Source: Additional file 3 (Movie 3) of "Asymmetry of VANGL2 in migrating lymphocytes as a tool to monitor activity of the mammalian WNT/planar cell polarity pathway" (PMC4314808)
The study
The authors use MEC1 cells, a human B-lymphocyte line from a chronic lymphocytic leukaemia patient, to study WNT/planar cell polarity (PCP) signalling in single cells. They film migration and the location of fluorescently tagged PCP proteins, with and without inhibitors.

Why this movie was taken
It tests the relation between the actin cytoskeleton, cell shape and the location of the PCP membrane protein VANGL2. Living MEC1 cells on a fibronectin-coated glass-bottom dish were imaged by laser scanning microscopy. Green is VANGL2-EGFP, introduced by transient transfection, so not every cell need be green; grey appears to be transmitted light. Some cells in the study also carried actin-RFP; whether red is shown here is not stated. Cytochalasin D, an inhibitor of actin polymerisation, was added after 22 min. Single panel; the red printed clock runs from 0 to 52.149 min. The interval is not given for this movie (20–40 s in the methods). No scale bar is visible; MEC1 cells are about 15–20 µm.

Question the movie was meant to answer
What happens, if anything, to cell shape, movement and the distribution of VANGL2-EGFP when cytochalasin D is added?

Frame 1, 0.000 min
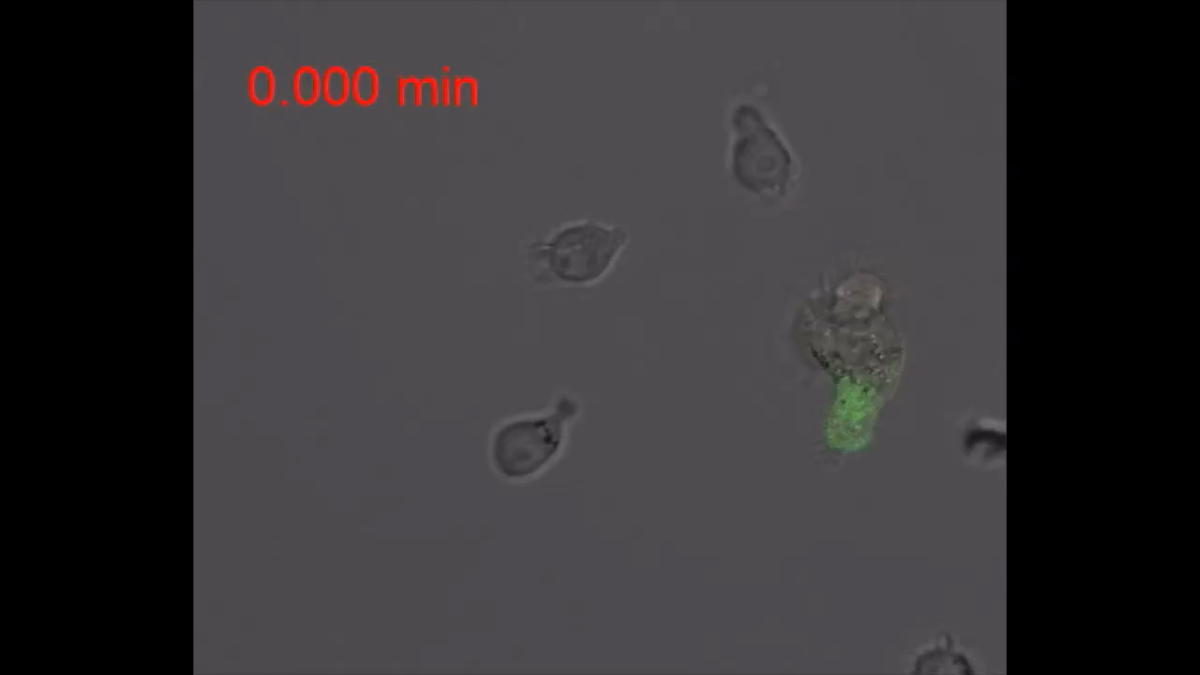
These MEC1 cells are leukaemic B lymphocytes resting on fibronectin, which they can grip through integrins. In migrating lymphocytes generally, actin polymerisation pushes out the leading edge, while cortical actomyosin contracts the body and shapes a narrow rear, the uropod. VANGL2 is a four-pass membrane protein of the PCP pathway, which in epithelia gathers on one side of each cell; here the question is whether a single cell's asymmetric VANGL2 depends on actin. Cytochalasin D, which caps filament barbed ends and blocks their growth, will test this after 22 min, so the frames before then serve as the cell's own control.

At the start, the cells are already polarised. Several untransfected cells are pear-shaped, with a knob or tapered tip at one end, and some bear fine projections, so their cortex is holding an asymmetric shape. The one clearly expressing cell, larger than its neighbours, concentrates VANGL2-EGFP in a blunt extension at one pole, with much weaker signal in the granular body and the rounded lobe opposite. The extension could be a leading protrusion or a uropod; one still cannot tell, and movement must decide. Some of the brightness may reflect local thickness or folded membrane, but the sharp drop at the extension's base suggests real enrichment.

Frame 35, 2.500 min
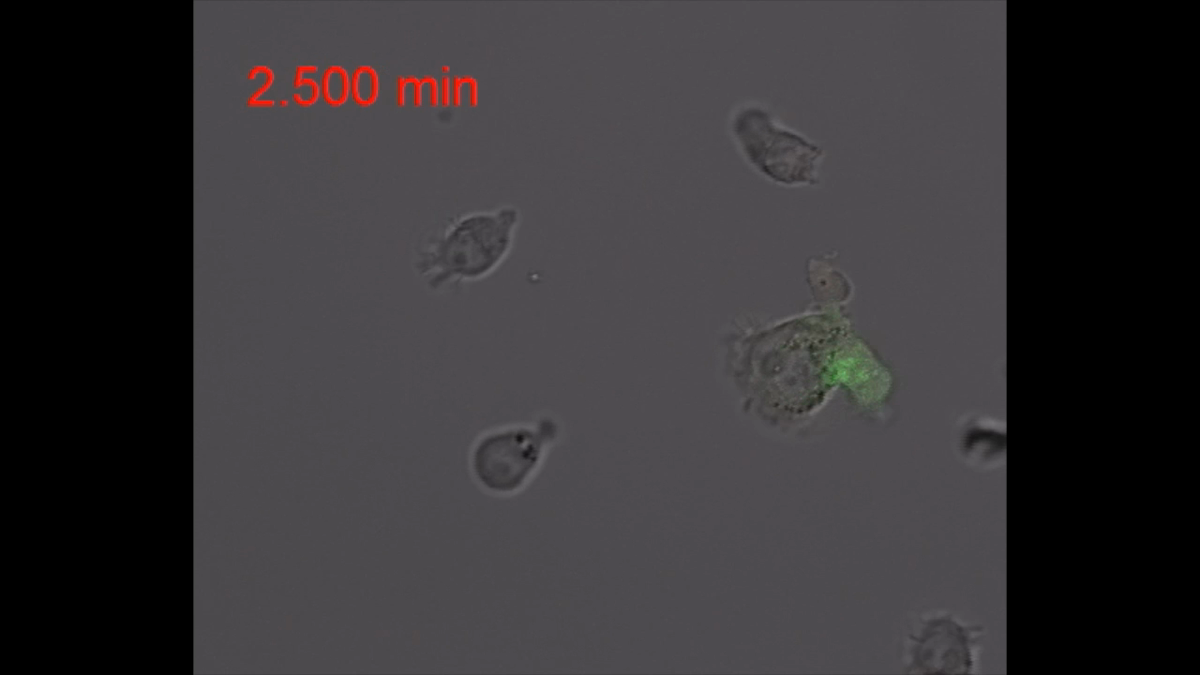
The cells are crawling, and their direction now identifies the poles. The fastest untransfected cell travels more than one body length, with a ruffling, finger-bearing edge in front and its tapered knob behind. Its neighbours also advance or extend away from their knobs, so these are probably uropods, kept narrow by actomyosin contraction while actin polymerisation drives the front.

The VANGL2-EGFP cell follows the same plan: its body spreads a broad, ruffled margin away from the bright extension, which swings round to trail on the opposite side. VANGL2 is therefore enriched at the rear, probably in a uropod, and keeps that asymmetry as the cell turns. Within the extension the signal becomes strongest near its base, perhaps through membrane redistribution, though folding or a focus change could contribute.

The rounded lobe I took for the opposite pole now stands out on a narrow connection, so it is more likely an attached small cell or fragment than the front. Drug has not yet been added; this is baseline motility.

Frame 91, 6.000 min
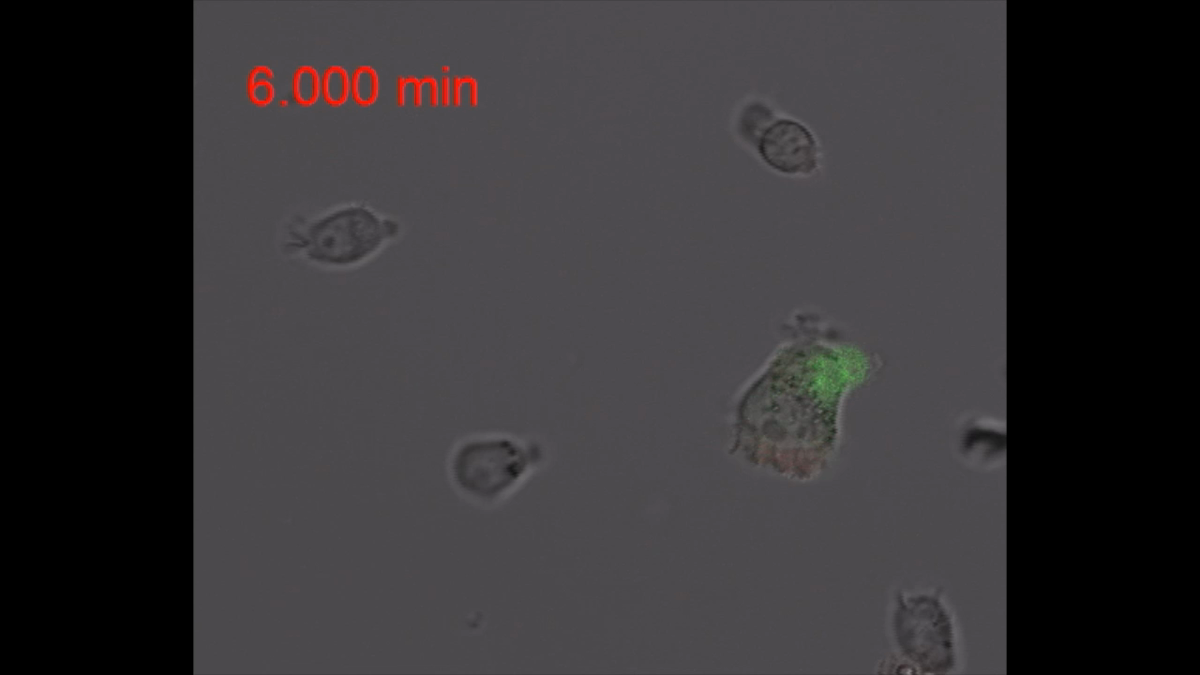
The VANGL2-EGFP cell steers by rebuilding its front. Its fringed margin draws in on one side while a broad, thin sheet grows on another, and the body turns and advances behind it, presumably driven by actin polymerisation. A second signal comes up in this sheet from about 3.5 min; it could be actin-RFP, but reflection from membrane lying close to the glass could look similar.

VANGL2 stays at the rear throughout. The bright extension shortens and blends into the body as the front pulls ahead, with weaker signal reaching into the granular region beside it, so the enrichment outlasts both the turn and the loss of the narrow neck. The attached lobe shrivels into an irregular remnant at the rear.

Among untransfected cells, the fastest moves another body length, fingers first and knob behind. Another repeatedly extends and withdraws spikes, then rounds up with almost no progress: protrusion alone does not guarantee migration, even before drug.

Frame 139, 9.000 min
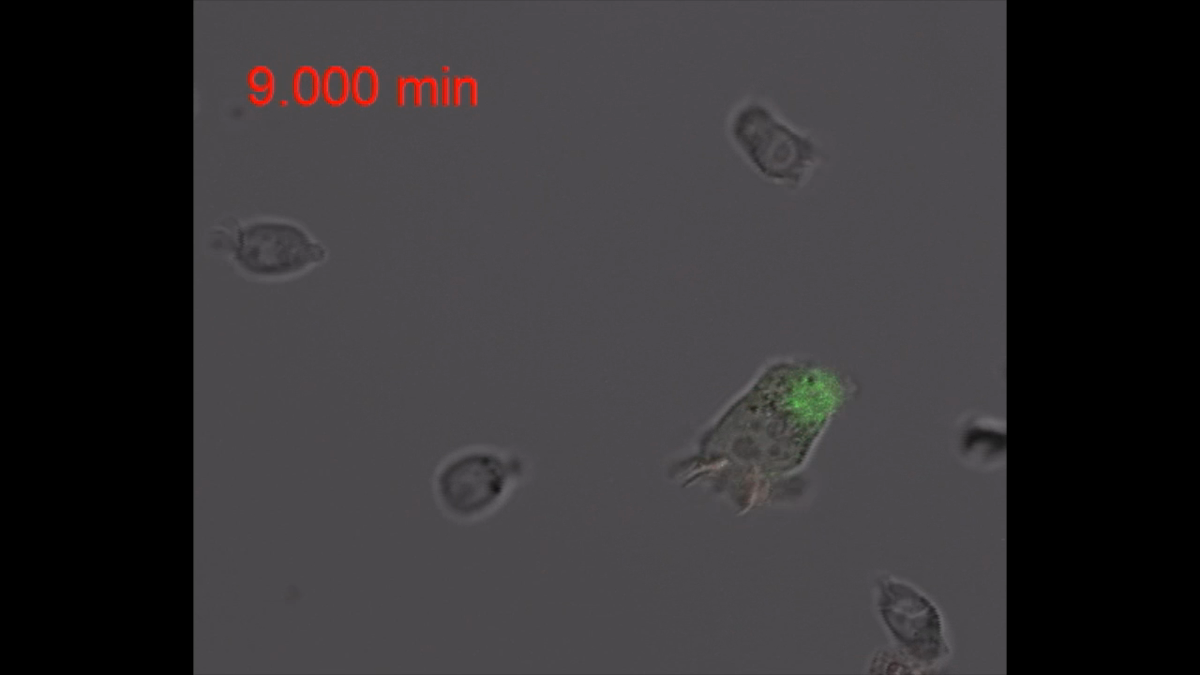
The VANGL2-EGFP cell is renewing its front again: its broad sheet pushes forward until about 7.5 min, then breaks into separate lobes and stiff ridges, the longest splaying out on one flank. These are probably ruffles or folds of actin-rich membrane lifting where adhesion is weak. The second signal shifts from the sheet into these ridges, as actin-RFP would. It is two to three times stronger here than in the faint edges of the one neighbour that shows any, and the other neighbours stay at background, so co-transfected actin-RFP is now likelier than reflection, though not proven.

The rear is far steadier. VANGL2 stays there and gathers into a rounder, more compact patch as the rear draws forward and the irregular remnant beside it disappears, perhaps retracted. Rear enrichment therefore does not depend on any one shape of the front.

The fastest neighbour keeps advancing, fingers first, but more slowly, covering only a little over half a body length. The cell that had rounded up sends out fingers from about 7 min and elongates, while its rear hardly moves: its earlier stall was reversible, and polarity is being rebuilt without drug.

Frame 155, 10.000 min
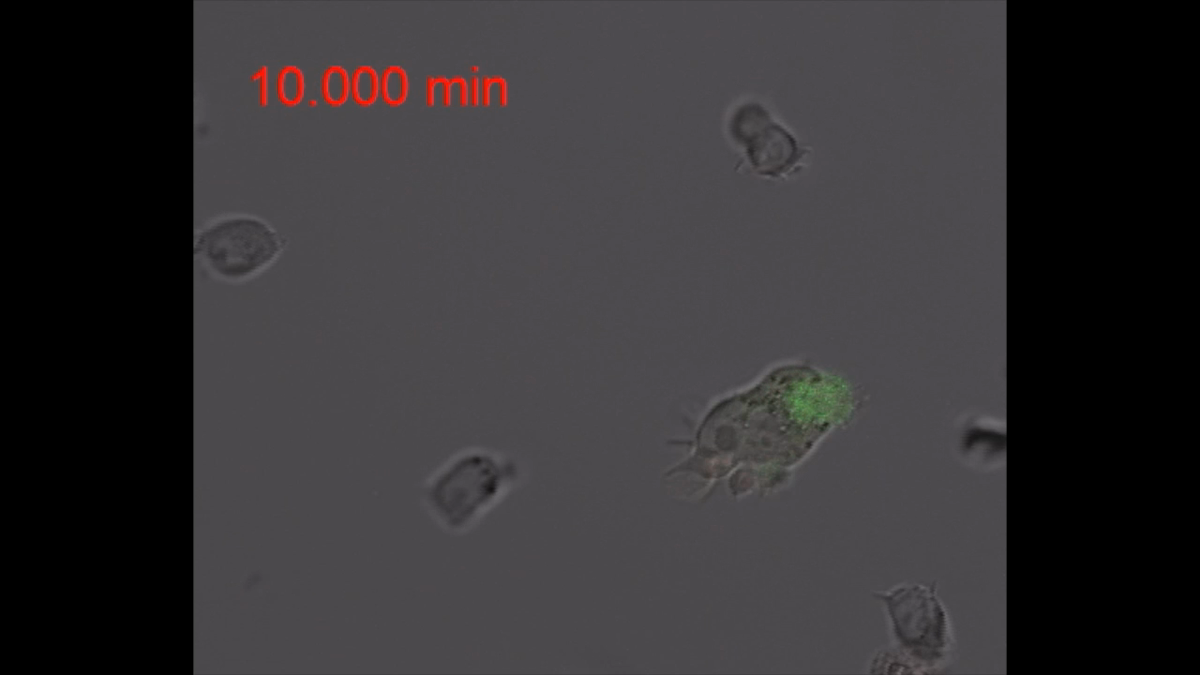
The cells keep remodelling shape and protrusions without drug, and the VANGL2-EGFP cell does so almost in place. Its front ridges give way to rounded lobes, a thin rounded veil and separate stiff spikes, while its rear barely moves. The lobes could be collapsing ruffles or pressure-driven blebs; these frames cannot separate them. VANGL2 stays concentrated at the rear, though the patch looks slightly broader and dimmer, which a small focus change could explain. A faint VANGL2 signal also appears in a lobe on one front flank, so the enrichment is strong but not exclusive.

The cell that was rebuilding its polarity now forms a sharp waist between a rounded rear lobe and its spiky body. Its front does not advance, so this is probably local cortical contraction shaping a uropod rather than stretching. The fastest cell reaches the field edge, its rear knob shrinking to a short tip as the body moves on. Two neighbours broaden their fronts, one into an angular margin, the other into an edge with spikes at its corners.

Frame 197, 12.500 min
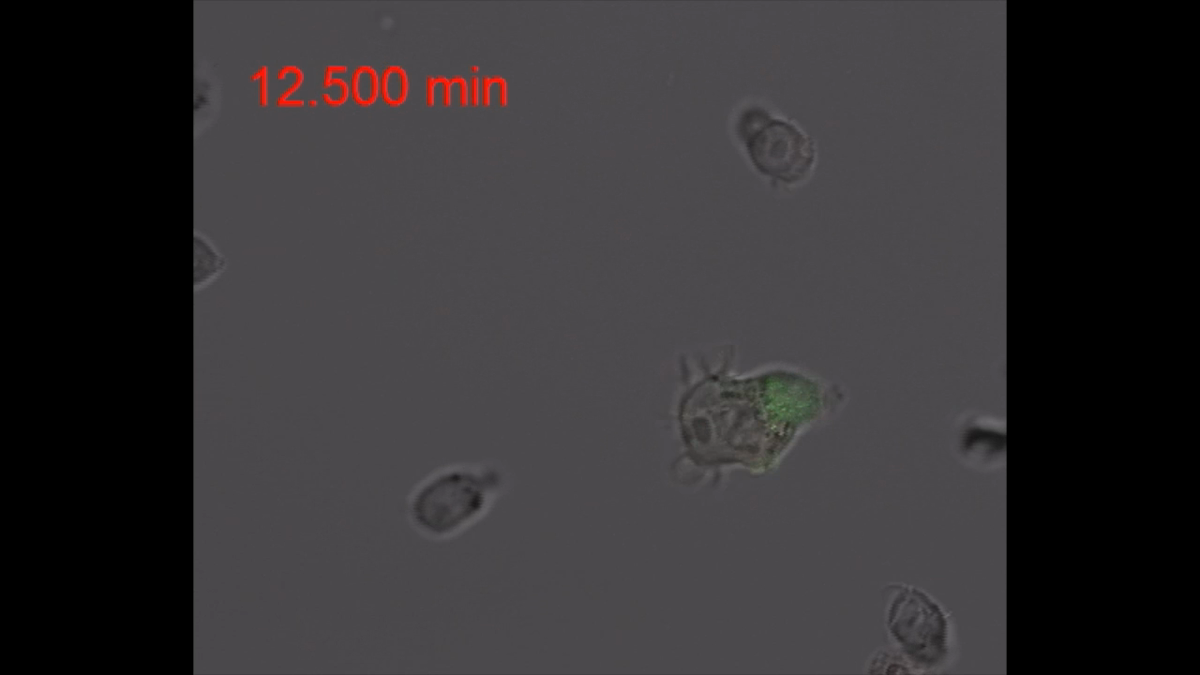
The VANGL2-EGFP cell now brings up its rear, finishing a step in which front and rear move at different times. Its long front ridges and lobes withdraw by about 11.5 min, and upright fingers rise on the opposite flank. The front edge gains little, but the rear draws forward, so the cell shortens and rounds, probably through actomyosin contraction and release of rear adhesions. A small granular tip trails behind, perhaps a retraction remnant. VANGL2 travels with the rear as a more compact patch, while weak signal persists on one flank. The patch also loses nearly half its signal before any drug, but cell outlines soften at the same time, so the focal plane is probably drifting away from it; bleaching could add to this. Brightness alone will be a poor guide to the drug's effect. The second signal fades as the front ridges withdraw, as either actin-RFP or reflection would.

The waisted cell's rear lobe shrinks while its body broadens and loses its spikes, suggesting contents pass forward, though focus could contribute. The neighbour with the angular front rounds into an oval and creeps on, knob trailing. The fastest cell has almost left the field. All this is still drug-free.

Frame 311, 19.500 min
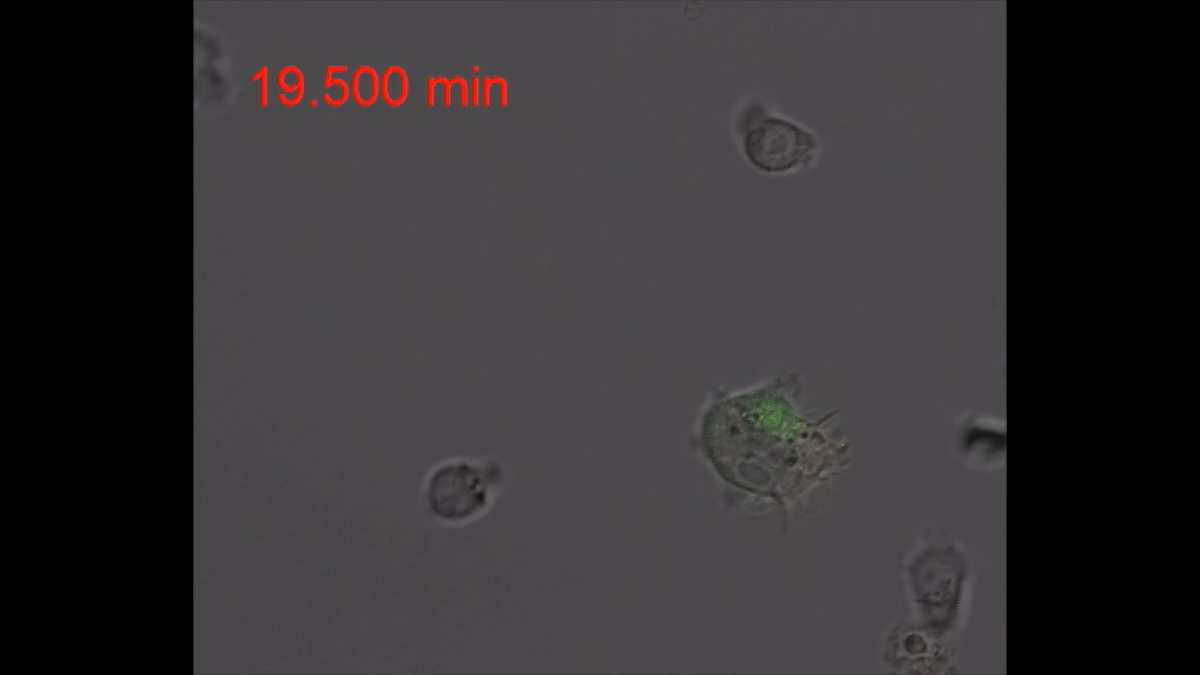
The VANGL2-EGFP cell, still drug-free, abandons its old front and reverses. Stiff spikes surround most of the cell by about 16 min, then disappear from the old front, which becomes smooth and draws back, while a ruffled, spiky fan grows on the flank next to VANGL2. Between about 15.5 and 19.5 min the cell's centre shifts back toward its former rear by about a third of its length, so actin assembly and contraction have probably exchanged sides of the cortex. The second signal follows this fan, fitting actin-RFP without excluding reflection.

The VANGL2 patch compacts and moves much less than the body, staying roughly opposite a large oval internal structure. It now borders the new protrusions rather than lying opposite them, so my "rear" label no longer strictly applies: VANGL2 asymmetry persists while front and patch lose their alignment. This matters for judging the drug.

Nearby, the knobbed oval cell repeatedly pushes out and withdraws smooth, bleb-like lobes up to about 17 min, then rounds up by 19 min, keeping its knob; its creeping has already stopped. The waisted cell extends fingers, then shortens again. Another elongates forward, its narrowed rear beside a granular neighbour.

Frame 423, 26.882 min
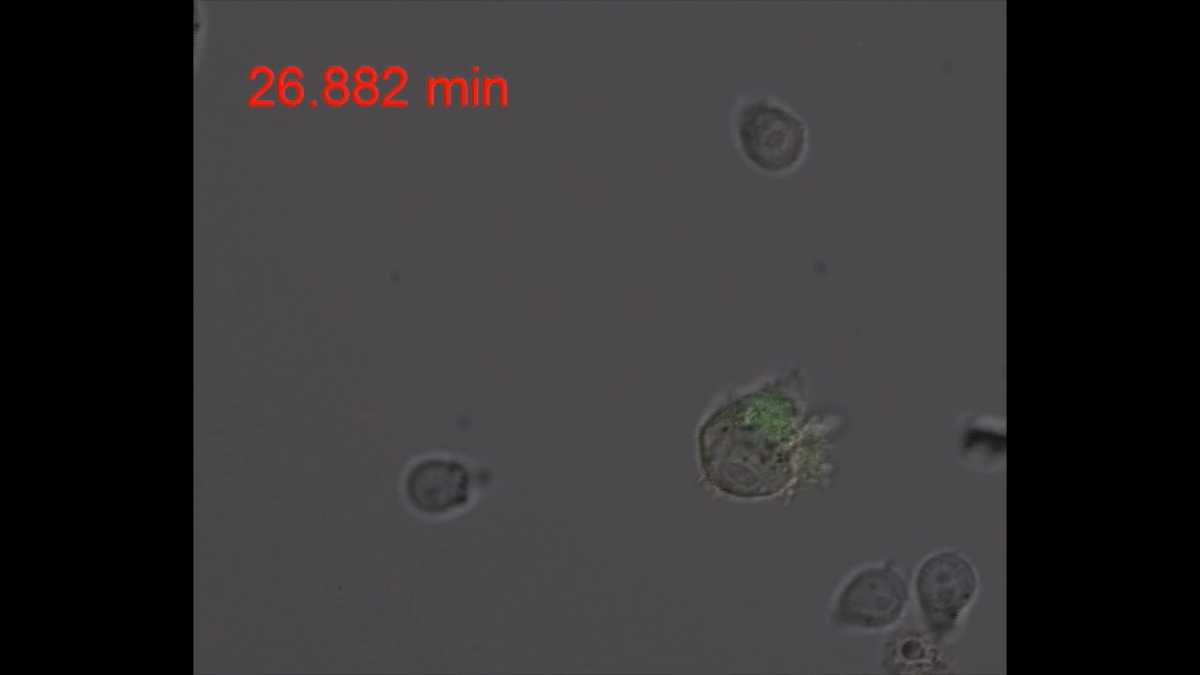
Cytochalasin D is now acting. Several cells lose their fine protrusions together, as expected when capped filament ends stop growing while disassembly and contraction continue. The VANGL2-EGFP cell still splays long, stiff spikes from its fan at 21.5 min, but the fan has folded and shortened by the first view after the addition (22.4 min), and by 23.4 min only short, knobbly remnants are left. Its body rounds without advancing. The second signal stays in these remnants, as clumped actin-RFP would, though reflection remains possible.

VANGL2 keeps its side of the cell, so its asymmetry outlasts the fan, at least for these first minutes. The bright core of the patch widens by about a third and its peak dims by about a quarter, without a fall in total signal, and weak VANGL2 signal overlaps the remnants; slight spreading, folded membrane or a focus change could explain this.

The cell anchored at the granular neighbour replaces its fingers with a bleb-like lobe, then a smooth front, but keeps its tapered rear. The knobbed cell, already rounded before drug, lengthens briefly until about 24 min and then stays put. Cells rounded before drug too, but not so synchronously. The cells appearing abruptly, one settling beside the anchored cell, were probably carried by flow from the addition.

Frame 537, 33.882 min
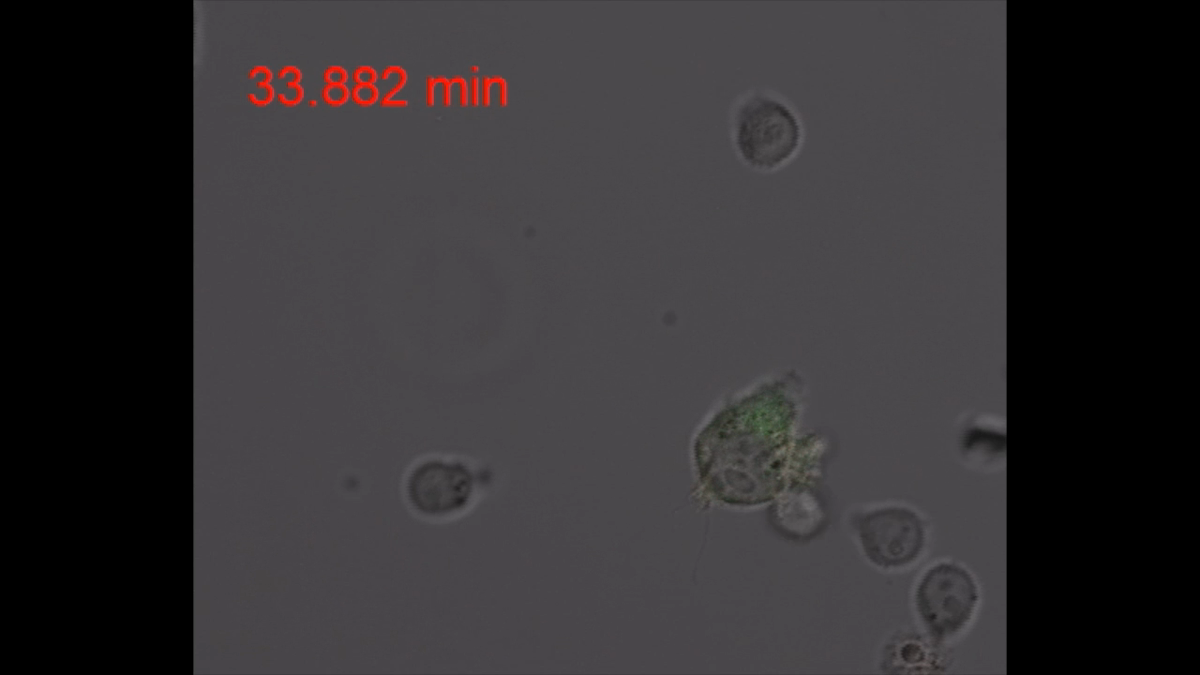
Under cytochalasin D, the VANGL2-EGFP cell is now arrested. No new fan or broad front forms, and its former fan persists as short, knobbly clumps that draw closer to the body, probably collapsed membrane and aggregated actin with too little filament growth to extend again. VANGL2 stays at the same pole about 12 min after the addition. Its patch is grainy and looks somewhat dimmer at the end, as bleaching or focus could also cause, but it does not spread around the cell. This weakens my suggestion of early dispersal: keeping this asymmetry apparently does not need continued protrusion, though drug-resistant actin could still anchor it.

The knobbed cell stays put, and the anchored cell shortens toward its attached tail, consistent with residual contraction. Its former neighbour drifts away and turns, then shifts abruptly after 32.4 min as a round cell arrives beside the VANGL2-EGFP cell. That suggests passive displacement of a loosely attached cell rather than crawling. The long thread now seen beside the VANGL2-EGFP cell could be a membrane tether or a drifting fibre.

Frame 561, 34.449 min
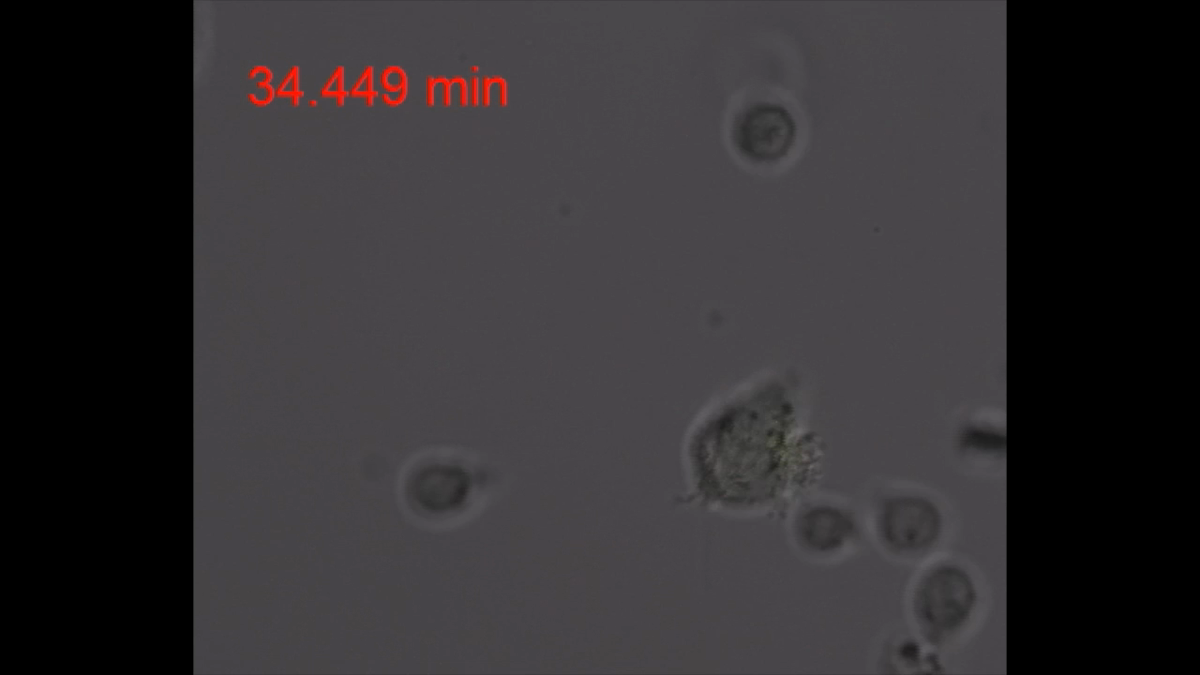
The VANGL2-EGFP cell stays arrested and polarised about 12 min after cytochalasin D. At 34.416 min VANGL2 still sits at the same pole, and the knobbly remnants of the old fan neither regrow nor spread. VANGL2 then almost vanishes by 34.449 min, but only 2 s later and as every cell blurs together, so this is loss of focus, not protein dispersal or degradation. The drop shows how strongly focus affects apparent brightness, so the slight dimming I noted earlier says little about the amount of VANGL2.

The round cell that arrived beside it settles into the focal plane and separates from its flank, while the loosely attached neighbour shifts in a similar direction. Neither extends a front, so both are probably displaced passively. The newcomer briefly shows weak signal in the VANGL2-EGFP channel and may be a second, dim expresser, although autofluorescence is possible. The knobbed and anchored cells stay put, consistent with continuing loss of motility.

